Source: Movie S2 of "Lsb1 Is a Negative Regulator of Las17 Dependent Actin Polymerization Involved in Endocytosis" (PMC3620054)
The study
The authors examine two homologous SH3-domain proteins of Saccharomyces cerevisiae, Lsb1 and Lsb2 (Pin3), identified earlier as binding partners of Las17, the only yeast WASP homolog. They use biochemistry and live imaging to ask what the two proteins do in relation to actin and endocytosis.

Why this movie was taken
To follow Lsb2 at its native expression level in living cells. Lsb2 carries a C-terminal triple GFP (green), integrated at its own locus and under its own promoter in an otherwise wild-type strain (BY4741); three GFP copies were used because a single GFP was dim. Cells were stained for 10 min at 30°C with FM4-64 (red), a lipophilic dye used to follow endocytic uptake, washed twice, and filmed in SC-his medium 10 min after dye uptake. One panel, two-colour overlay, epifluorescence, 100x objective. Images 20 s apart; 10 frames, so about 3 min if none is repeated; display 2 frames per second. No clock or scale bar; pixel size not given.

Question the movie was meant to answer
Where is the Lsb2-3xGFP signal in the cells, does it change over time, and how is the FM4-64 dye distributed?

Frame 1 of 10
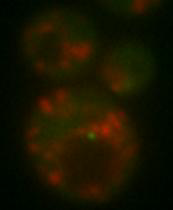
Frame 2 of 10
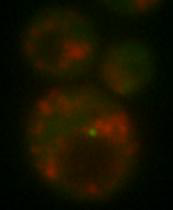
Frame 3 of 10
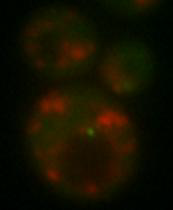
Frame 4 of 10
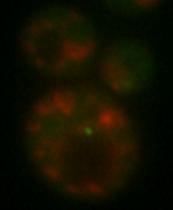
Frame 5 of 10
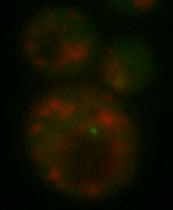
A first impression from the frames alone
One long-lived, spatially confined Lsb2 assembly beside the presumed vacuole. Seen: a single compact Lsb2-3xGFP punctum is present in every frame (about 180 s at the stated interval). It stays within about its own width while the dye-filled bodies around it regroup, and it reverses one sideways step in frames 4-6. Known: yeast cortical actin patches last tens of seconds and lie at the plasma membrane, and Lsb2 can aggregate and form a metastable prion. Inference: this is more likely a tethered or trapped protein assembly, such as a perivacuolar IPOD-like deposit, than an endocytic site. An Lsb2 condensate, a site on a poorly labelled membrane, or an assembly promoted by the triple GFP are also possible. A deposit at native expression in unstressed wild-type cells would be notable.

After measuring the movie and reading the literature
One Lsb2 spot stays put for three minutes
In one yeast cell a single bright spot of the protein Lsb2 stays in the same small area for about three minutes, as the paper itself reports in brief, and the movie cannot show whether it is a clump of misfolded protein or some other structure.

The tests that would identify this spot (aggregate, vacuole and actin markers, FRAP, fast 3D imaging) cannot be run on these files, so its nature stays open. The count is one sharp punctum, in one cell, in one movie, seen in 10 of 10 frames.

Within that limit the first reader's observation holds. The spot is 21-31 robust standard deviations above background in every frame, unsaturated, with no repeated frames. Relative to the cell it wanders with an RMS radius of 2.0 pixels, less than its own 6-pixel width, and its mean squared displacement does not grow. In frames 4-6 it steps about 5 pixels sideways and back while the cell moves less than one. The dye bodies rearrange meanwhile. In projection it lies well inside the cell, beside a dark, probably vacuolar, compartment, but it follows that compartment no more tightly than it follows the cell, so tethering there is not shown.

Movie S1 gives the contrast. The brightest Lsb1 spots in three of three cells wander 13-23 pixels. Two measurements temper this. A dimmer Lsb1 spot wanders only 8 pixels, and the other Lsb2 signal in Movie S2, an out-of-focus blob in the small cell, moves more than the main spot, 4.5 pixels. The contrast is therefore large for the bright spots but not absolute, and linking in Movie S1 is ambiguous.

The paper reports this. It gives a single Lsb2-3xGFP punctum in 12% of cells and says the puncta have reduced mobility, citing this movie, and credits an earlier study with single native-promoter puncta. Figure S6 shows them with one GFP and with three, so the triple tag is not required for a punctum. The paper leaves out numbers, the position by the dark compartment and the single reversal.

A cluster of Lsb2 oligomers with actin regulators fits best with the paper's self-association and overexpression data. A perivacuolar amyloid deposit fits the single confined location and the known metastable prion, but nothing here tests it. The paper's Hsp104 argument against misfolding is weakened, not overturned, by an Hsp104-resistant Lsb2 prion in cells lacking Ssb. A cortical patch is unlikely but not excluded.

Commitment: a persistent low-mobility assembly in this cell, about 80%; an amyloid or IPOD-like deposit, 15-20%. The observation is sound, already published and of low interest. Two key Lsb2 papers were not readable.

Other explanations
All untested for lack of markers. First four plus the nuclear site are alternatives for identity and sum to about 95%.
1. Reversible cluster of Lsb2 oligomers with Las17/actin regulators, about 45%. FOR: self-association; overexpressed puncta contain Las17 and partly Sla1/Abp1. AGAINST: colocalisation data are from overexpression only.
2. Perivacuolar amyloid or IPOD-like deposit, about 15-20%. FOR: single, confined, beside the presumed vacuole; IPOD is a single perivacuolar deposit; Lsb2 can form a metastable prion. AGAINST: no marker; spot position is no tighter relative to the dark compartment than to the cell (2.0 and 2.0 px); the paper argues against misfolding because puncta persist with excess Hsp104, an argument weakened by the Hsp104-resistant [LSB+] of Ssb-lacking cells.
3. Site on a membrane organelle, about 15-20%. FOR: confined at a compartment margin. AGAINST: the brightest red body lies 15-26 px away at a changing distance; red at the spot itself cannot be read.
4. Cortical endocytic patch, or successive patches at one site, about 10%. FOR: 20-s sampling, no depth. AGAINST: 10 of 10 frames, only gradual dimming, 34-39 px from the projected edge.
5. Nuclear-margin site if the dark area is the nucleus, about 5%. Unmarked.
6. Imaging artefact or autofluorescence, under 5%. AGAINST: moves within the cell, similar puncta in Fig S6. No untagged control was shown.

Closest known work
Nearest, opened: PMC3620054 (source). Same movie, same single low-mobility punctum. Left as new: only numbers for one spot, its position beside a dark compartment, and one reversal.
PMC10218661 (opened): Lsb2-GFP aggregates seen in cells, metastable [LSB+] prion after overproduction or heat. Differs: copper promoter plasmid; no tracking in the parts read.
PMC5045159 (opened): single perivacuolar IPOD of prion-domain GFP; says Lsb2 is scarce in unstressed cells. Passages read show no Lsb2 imaging.
PMC6052365 (opened): IPOD review; cites the 2011 Lsb2 paper only for actin-patch prion conversion.
PMC10062554 (opened): review; overexpressed Lsb2-GFP transiently colocalises with Sup35.
PMC3151368 (2011) and PMC5267347 (2017): tried, not readable. The source says the 2011 paper already saw native-promoter Lsb2-GFP as single puncta in 10-20% of cells.

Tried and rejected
Cell drift as the cause of the frame 4-6 step: rejected. Duplicated frames, saturation: none. Colocalisation with FM4-64 at the spot: abandoned, codec artefacts. Attachment to the dark compartment: tested, no tighter than to the cell (2.0 and 2.0 px). Second confined Lsb2 punctum: the small-cell blob is out of focus and moves more. 'All Lsb1 spots are highly mobile': rejected, one dim spot is less so. An earlier '10-20 times' mobility ratio was wrong and is withdrawn; 6-11 for the bright spots, about 4 for the dim one. Brightness loss as turnover: inseparable from bleaching and focus. Smaller steps after frame 6: post hoc, not claimed. Triple GFP as sole cause of puncta: disfavoured.

